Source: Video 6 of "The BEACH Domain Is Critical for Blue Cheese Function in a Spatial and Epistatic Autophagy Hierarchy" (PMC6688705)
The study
The authors examine how Blue cheese (Bchs), a BEACH domain adaptor protein, relates to autophagy and motor neuron survival in fly larvae, and where Bchs lies relative to autophagic compartments under different stimuli.

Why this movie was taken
It is one of a live-imaging set comparing basal conditions, nutrient starvation and huntingtin expression. Primary neurons cultured from third-instar larval brains express, via elav-Gal4, GFP-bchs-1 (green, the longest Bchs isoform) and mCherry-Atg8a (red, a marker of later autophagic compartments). Here the neurons were placed in HL-3 saline (nutrient starvation) at room temperature and imaged immediately. Single panel, merged colours, one focal plane, deconvolved; one frame every 10 min for 4 h, with a printed clock. Scale bar 15 (unit not printed, presumably µm).

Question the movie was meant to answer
During starvation, do the red and green signals change in number, size, shape or position, and how do they lie relative to each other?

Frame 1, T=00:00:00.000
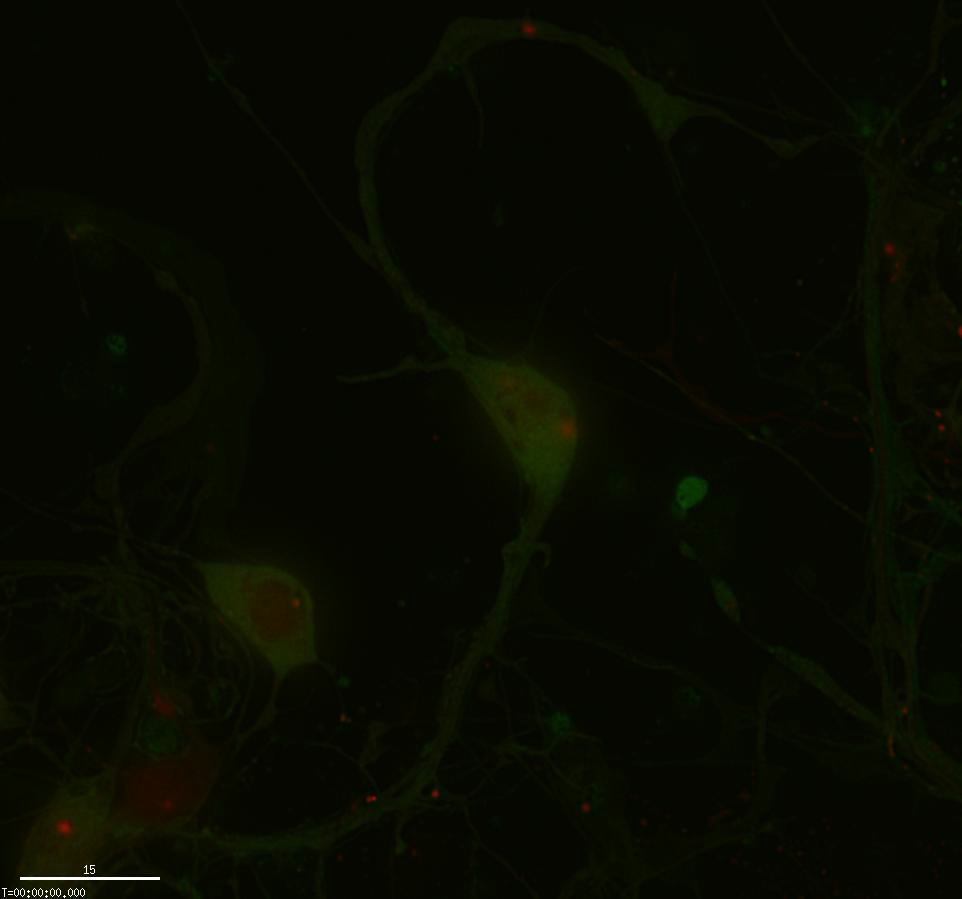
These are cultured larval motor or other central neurons, with cell bodies of roughly 10–15 µm sending out thick neurites that branch and bundle with their neighbours. Their long processes depend on autophagy: Atg8a is lipidated onto forming autophagosomes, which then fuse with lysosomes and are degraded. Because mCherry withstands acid, mCherry-Atg8a puncta probably include many autolysosomes. Bchs is a very large BEACH-domain adaptor whose human relative, ALFY, links aggregated cargo to the autophagy machinery. Withdrawing nutrients asks whether starvation makes new Atg8a compartments and draws Bchs to them.

At the start the system looks close to basal. GFP-Bchs is spread through the cytoplasm of the somata and neurites, with no clear puncta in the two best-resolved cell bodies, so most of it is probably not concentrated on membranes. The nucleus of the lower of these cells excludes Bchs, as expected for so large a protein, but holds diffuse Atg8a, which is small enough to enter. Each soma has only one or a few Atg8a puncta, with others scattered along neurites, and Bchs is not obviously enriched at them. Neighbours differ in their balance of the two markers, probably from uneven expression. The compact, Bchs-bright bodies lying outside the somata may be neurite swellings or cell remnants.

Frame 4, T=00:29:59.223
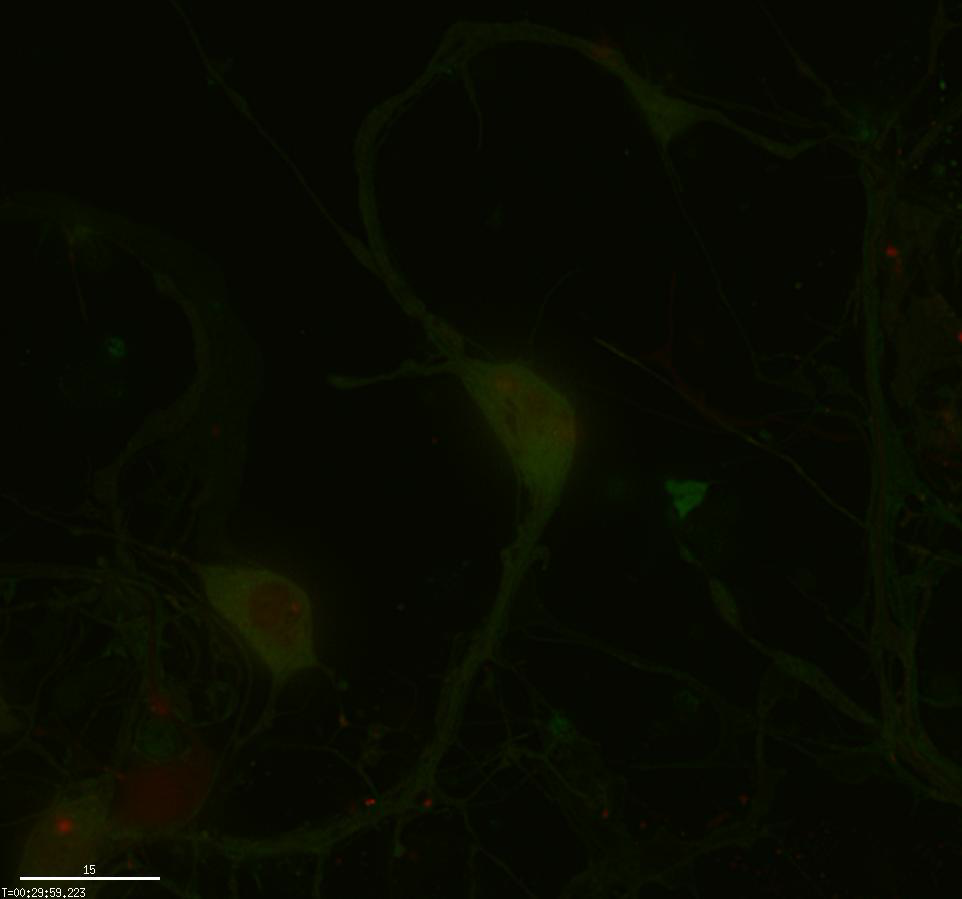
Half an hour without nutrients has not yet produced a visible wave of Atg8a compartments, and Bchs remains diffuse in the somata, with no clear recruitment to Atg8a puncta. The existing compartments are changing place or focus instead. In the arched neurite, a punctum stays put for 10 min, then appears about 4 µm nearer the central soma at 20 min. By 30 min that spot is gone and a blurrier one lies on the far side. This could be one organelle reversing on microtubule motors or two different ones; 10-min sampling cannot tell.

The central soma's edge punctum fades stepwise, probably by leaving the focal plane, though degradation or bleaching could contribute. The juxtanuclear punctum in the lower neuron persists but dims.

The central neuron's short process acquires a bulbous tip by 20 min. The compact Bchs-bright body turns from round to angular between 20 and 30 min, so it is deformable, possibly a neurite ending above the nearby varicosities.

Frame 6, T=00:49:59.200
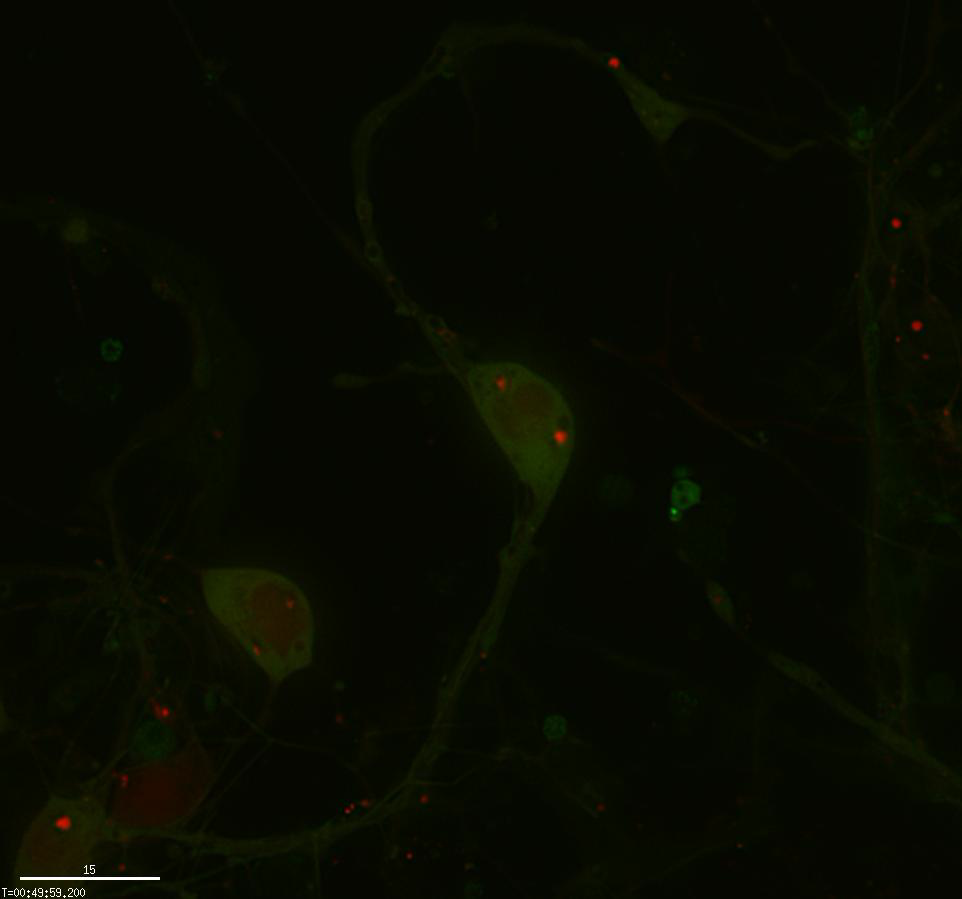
The neurons now show sharper Atg8a compartments and vacuoles, but the focal plane has probably shifted: fine neurites fade as soma interiors sharpen, so the brighter puncta cannot simply be counted as new autophagosomes. In the central soma, the edge and upper puncta both brighten by 40 min at their old sites and are crisp at 50 min, so the edge punctum had left focus rather than been degraded. The blurred spot in the arched neurite also sharpens nearly in place. Where that neurite joins the central soma, weak Atg8a spots appear beside a vacuole. They are candidates for local formation or delivery, though the new plane alone could reveal them.

The lower neuron gains a second Atg8a punctum. It lies beside the nucleus at 40 min and about 3 µm away, near the cell base, at 50 min, so one organelle may be moving through the cytoplasm.

Round vacuoles excluding both markers appear in somata and neurites, one beside the central edge punctum. They could be swollen endolysosomes or a response to the saline. Bchs stays diffuse in the somata, without clear recruitment to Atg8a.

The compact Bchs-bright body gains visible internal vacuoles, smaller neighbouring bodies and a very bright Bchs spot. This suggests blebbing or fragmentation, partly revealed by focus, rather than autophagic recruitment.

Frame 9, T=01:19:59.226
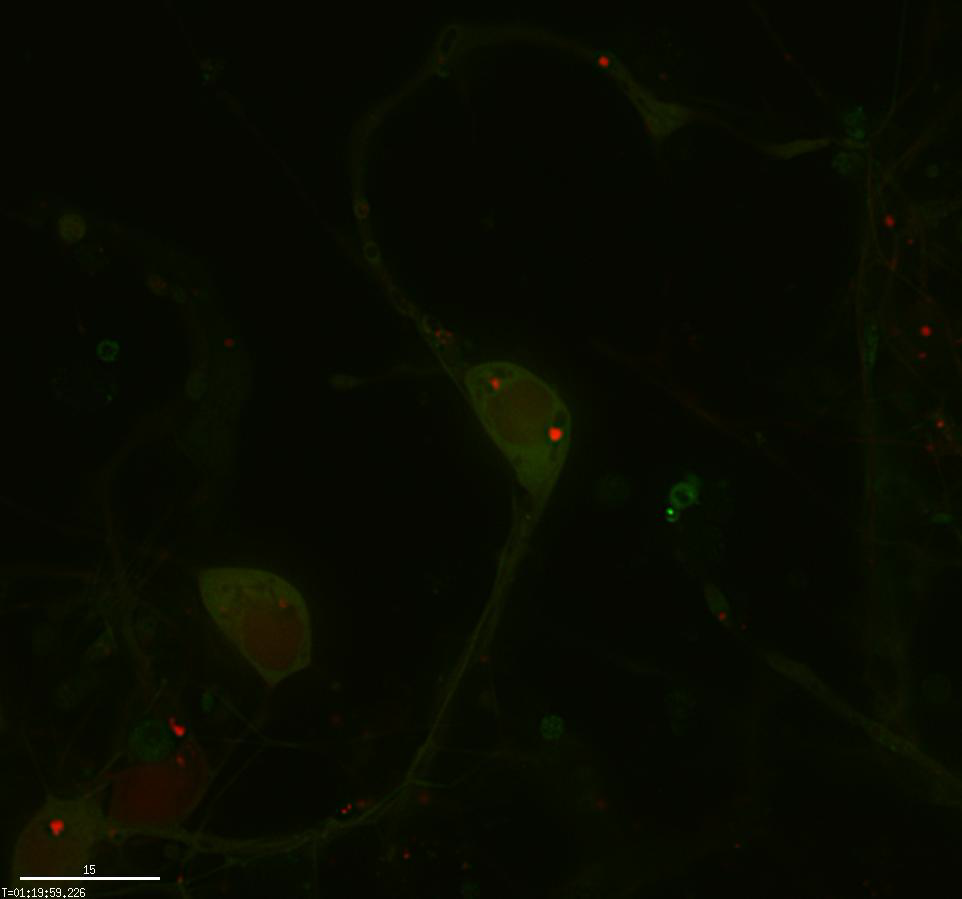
The neurons are remodelling and moving Atg8a compartments rather than filling with new ones, and Bchs still shows no clear recruitment to them. The Atg8a-rich neuron shows the clearest movement. Its large hooked compartment sits in the base of a process until 60 min, then advances about 2–3 µm toward the soma by 80 min. In mammalian neurons, autophagosomes are carried by dynein to the lysosome-rich soma (PMC11455771), so this may be soma-ward delivery, though much slower than a sustained motor run.

In the central soma both puncta persist, the edge one beside an enlarged Bchs-poor space, as if Atg8a cargo lies within or beside a swollen autolysosome; deconvolution can exaggerate dark surrounds. Where the arched neurite enters this soma, Atg8a spots brighten and become several from 60 min, while the edge compartment barely changes. This suggests a local gain.

The lower neuron's basal punctum is gone by 60 min, when a spot lies back beside the nucleus; two spots show at 70 min and only a faint one at 80 min, so shuttling or passage through the plane is likely. The spindle-shaped swelling's punctum shifts about 1 µm toward one end by 60 min, then about 2 µm toward the other, so it shuttles rather than being exported.

Bchs-excluding vacuoles become more evident in somata and the arched neurite, perhaps as endolysosomes or ER swell. The compact Bchs-bright body becomes ring-like around one cavity.

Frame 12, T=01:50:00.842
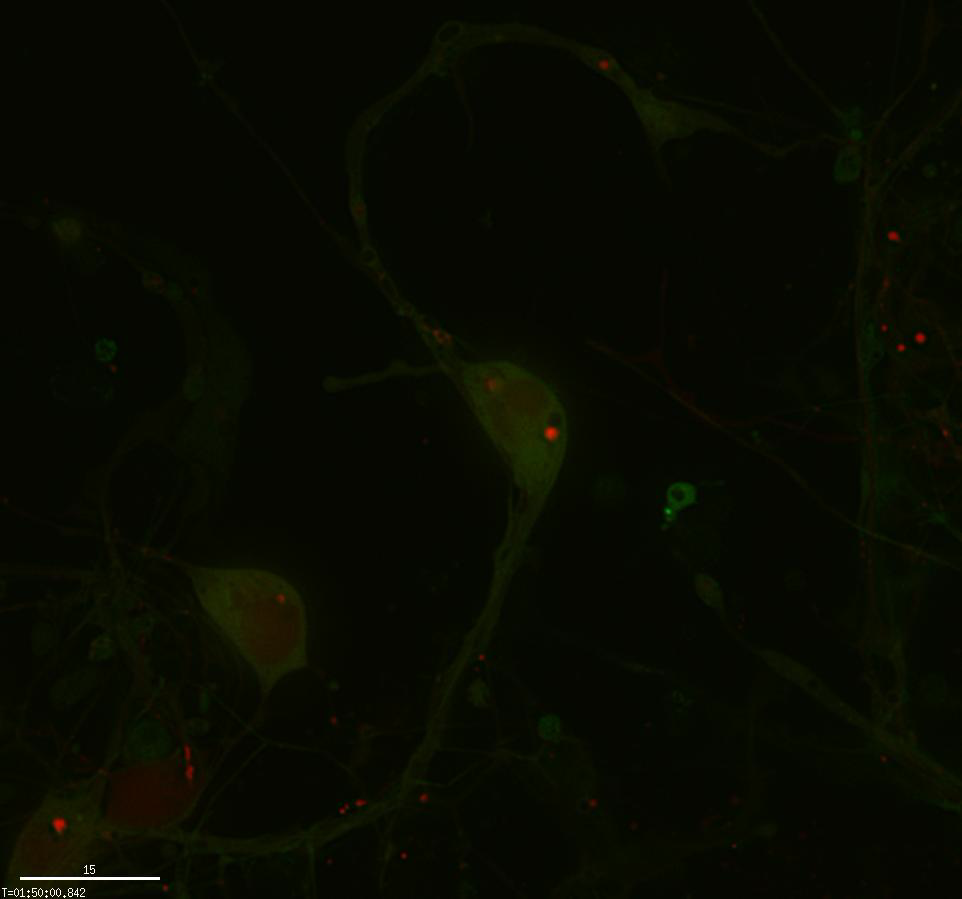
The Atg8a-rich neuron brings its hooked compartment from the base of a process into the soma. The compartment separates into pieces at 90 min, clusters at 100 min and forms an elongated chain along the cell edge at 110 min, about 4 µm further in than at 80 min and 6 µm from where it sat at 60 min. Passing around the neighbouring round body, its steady soma-ward course over several frames argues for real transport, probably along microtubules, while focus may account for some of the changing shape.

The central soma's edge punctum remains bright beside its Bchs-poor vacuole, which favours a long-lived, probably lysosome-related compartment over rapid autophagosome turnover. The focal plane moves deeper into the somata until 100 min, then back toward the neurites, so added neurite puncta and fainter soma vacuoles at 110 min are not by themselves evidence of formation or recovery. The Atg8a cluster at the junction of the arched neurite and central soma is an exception: it brightens again at 110 min as the edge compartment dims slightly, supporting a local gain. A small Atg8a punctum also shows in the triangular swelling at 100 min and is out of view at 110 min.

Bchs does not gather on any of these compartments. The spindle swelling's punctum shifts back inward and fades, consistent with shuttling. The compact Bchs-bright body keeps its cavity, so any degeneration is slow.

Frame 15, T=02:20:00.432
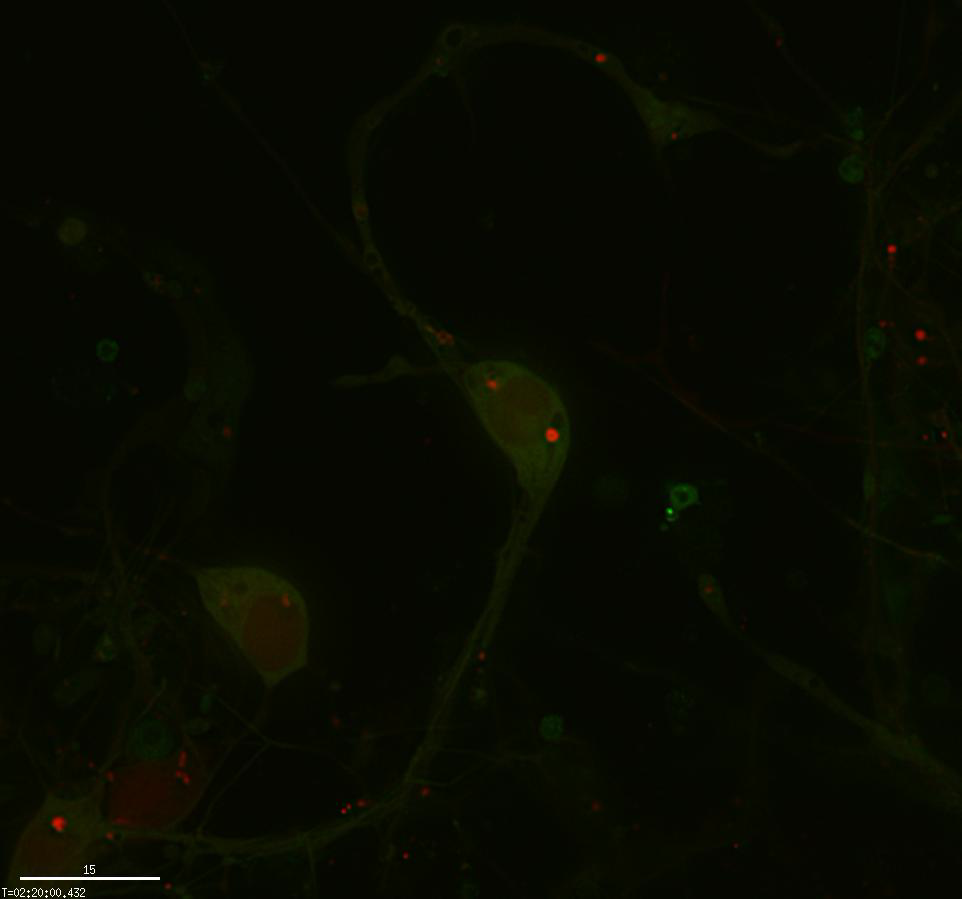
The neurons are repositioning a mostly long-lived set of Atg8a compartments, still without a general starvation surge or clear gathering of diffuse Bchs on them. Both central soma puncta persist. The Atg8a cluster where the arched neurite joins this soma continues to brighten slowly while the edge compartment stays nearly constant, so this site is probably accumulating Atg8a compartments, by formation there or by delivery along the neurite. In the triangular swelling, the Atg8a punctum seen at 100 min is back in view at 120 min and stays through 140 min, shifting about 1–2 µm between frames as small Bchs-poor vacuoles emerge beside it.

The Atg8a-rich neuron's edge chain gives way to spots scattered across the soma at 130 min, most of which are at the edge again by 140 min. After entering the soma, the compartments no longer show a steady direction; movement through the plane explains part of this. The lower neuron's punctum on the far side of its nucleus likewise brightens, then dims, and its clearer vacuoles coincide with renewed focus inside the soma.

The central short process loses its bulbous tip by 120 min and carries a swelling midway along, still present at 140 min, so its membrane and cytoskeleton remain active despite starvation.

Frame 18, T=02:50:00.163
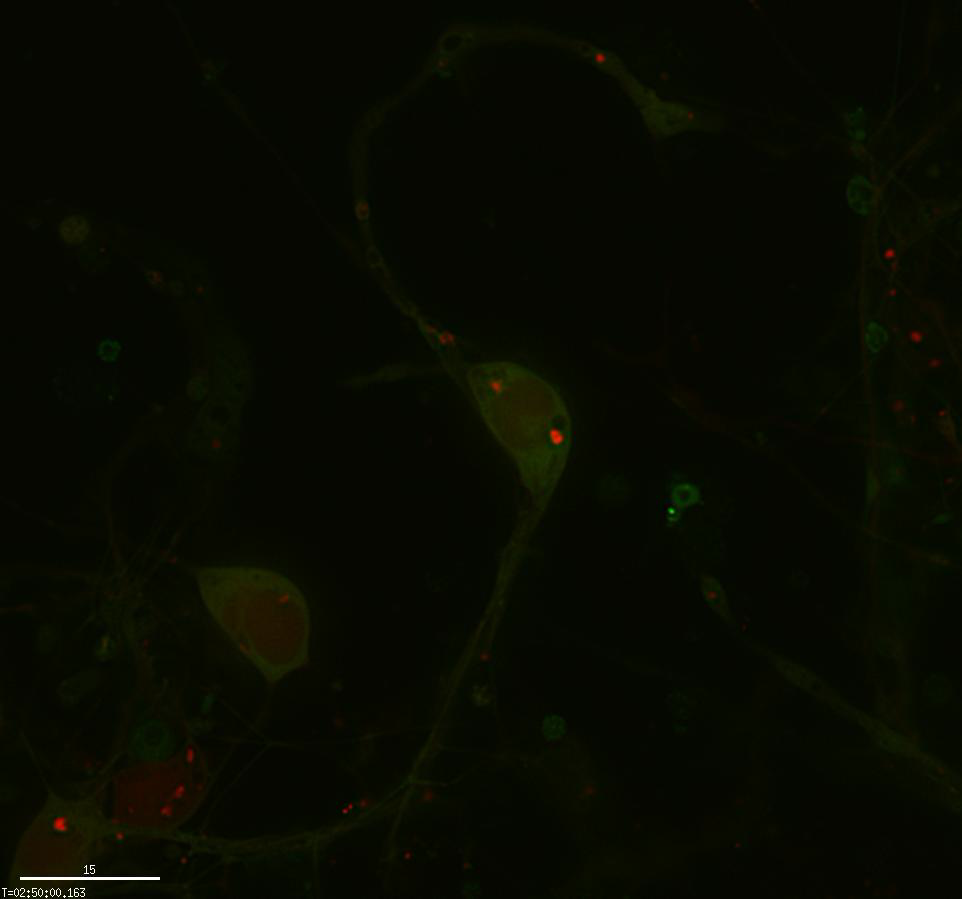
The neurons are still reshaping and moving existing Atg8a compartments, with no general rise in their number and no clear gathering of diffuse Bchs on them. The central soma's edge compartment, nearly round at 140 min, is elongated at 150 min and two-lobed at 160 and 170 min, beside its Bchs-poor vacuole. A second Atg8a organelle may be docking or fusing with it, or the compartment may be dividing; rotation of an already lobed structure would look similar. The Atg8a cluster at the entry of the arched neurite into this soma brightens further by 160 min, so the local accumulation there continues.

In the Atg8a-rich neuron, compartments leave the edge cluster and by 160 min lie across the soma, then nearer its lower margin as elongated pieces. This wider spread favours real redistribution, perhaps along microtubules, although focus contributes.

The triangular swelling's punctum vanishes at 150 min, and one appears on the swelling's other side by 160 min. If it is the same organelle, it moved about 3 µm. The lower neuron's punctum on the far side of its nucleus is sharp at 150 min and gone at 160 min, and a faint spot lies near the cell base at 170 min, again compatible with an organelle moving or passing through the plane.

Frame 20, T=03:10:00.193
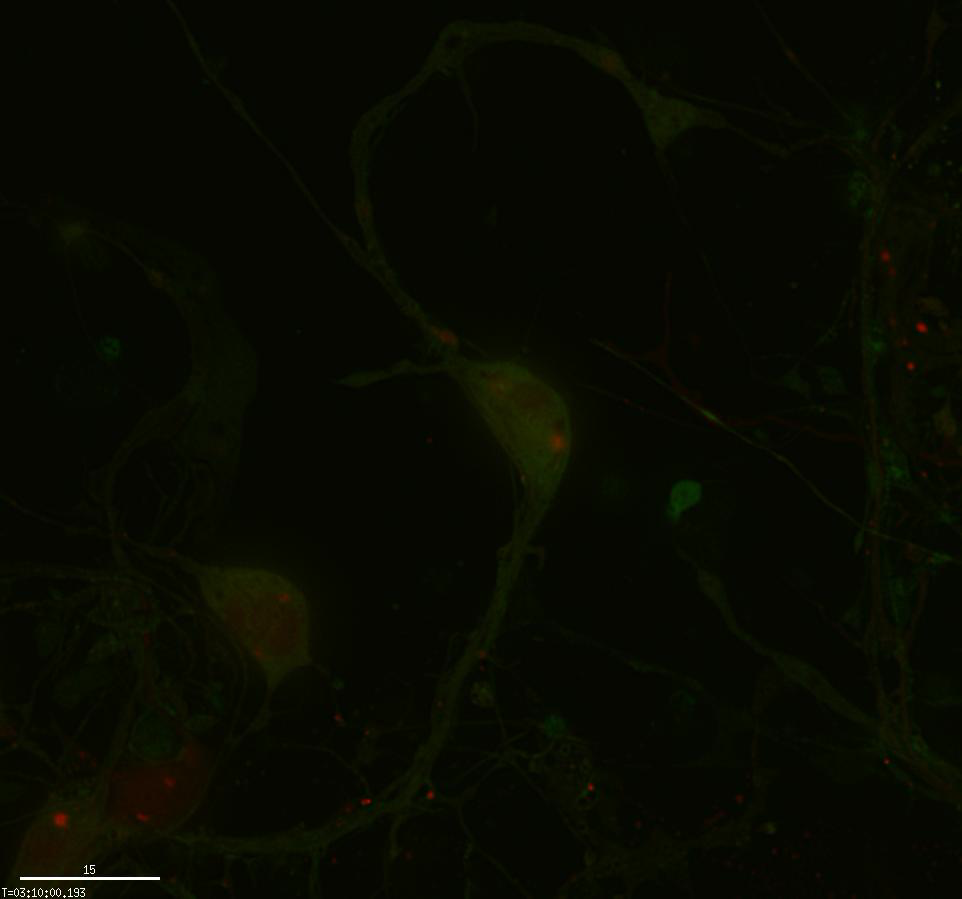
The neurons keep a continuous neurite network after three hours without nutrients, but their cytoplasm is becoming vacuolated. With the focal plane back at the neurites by 180 min, a thin, flat cell region below the central neuron holds clusters of small Bchs-lined, Bchs-poor vacuoles, up to about 1.5 µm across; in a similar plane it was nearly smooth at the start and had only a few faint rings by 10–30 min. Focus alone therefore does not explain them. Swollen endolysosomes or ER, or saline stress, are possible.

There is no widespread fragmentation, no general starvation surge of Atg8a compartments and no clear Bchs gathering on them. The cluster where the arched neurite joins the central soma is now obvious at a site that showed almost no Atg8a puncta in the first 30 min, which makes this local gain convincing. Diffuse Bchs in the central soma is about a fifth dimmer than at the start while diffuse Atg8a is unchanged, from bleaching of GFP or loss of protein. The central soma's two compartments blur at their old sites, so their dimming does not show degradation.

Paired Atg8a puncta in the lower neurite bundle are sharp where a pair lay at 0–30 min; the pair seen further along at mid-movie lies in the deeper plane, so no transport is needed. The Atg8a-rich neuron's elongated pieces give way to two separate spots.

The compact Bchs-bright body looks solid again, so its cavity probably lies above this plane.

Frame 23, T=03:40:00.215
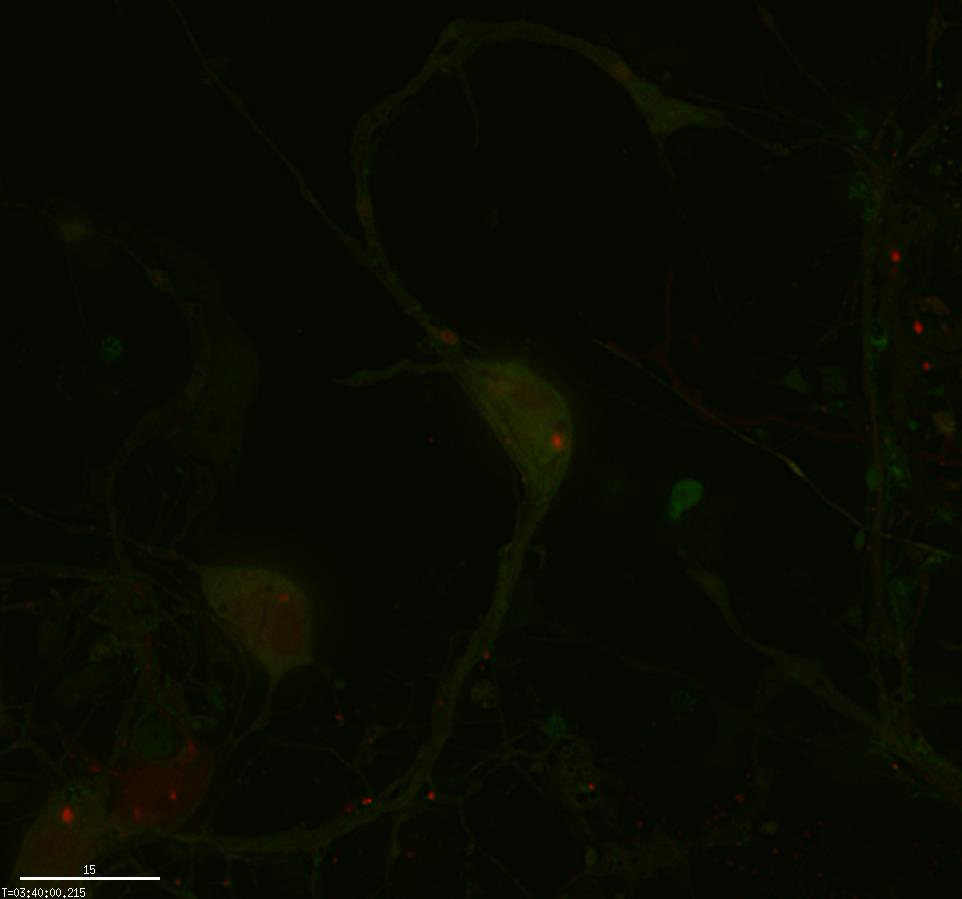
A thin neurite is moving a compact package of cytoplasm along its length, so transport and membrane remodelling continue well into starvation. A spindle-shaped swelling carrying both Bchs and Atg8a barely moves until 200 min, then advances about 4–5 µm by 210 min and another 7 µm by 220 min, toward the neurite bundle. This pace of roughly 0.6 µm/min while moving is far slower than a sustained motor run and also slower than the 2–3 µm/min of growth-cone-like actin waves in mammalian neurons (PMC4805541). It could still be a travelling varicosity or slow cytoskeletal wave, or a stop-and-go organelle cluster. Overlap in a swelling this small does not show that Bchs was recruited to Atg8a membranes.

Beside that bundle, one Atg8a compartment with a faint companion appears as two spots at 200 min and one elongated spot at 210 min, then a bright spot with a dim tail. The pair may be fusing, or changing depth. Bchs also outlines a small cavity in the bundle, without obvious Atg8a.

The lower bundle's paired puncta and the cluster at the base of the arched neurite stay put, so not all neurite compartments are moving. Vacuoles persist in the flat region below the central neuron. The central edge compartment persists, and there is still no general Atg8a surge.

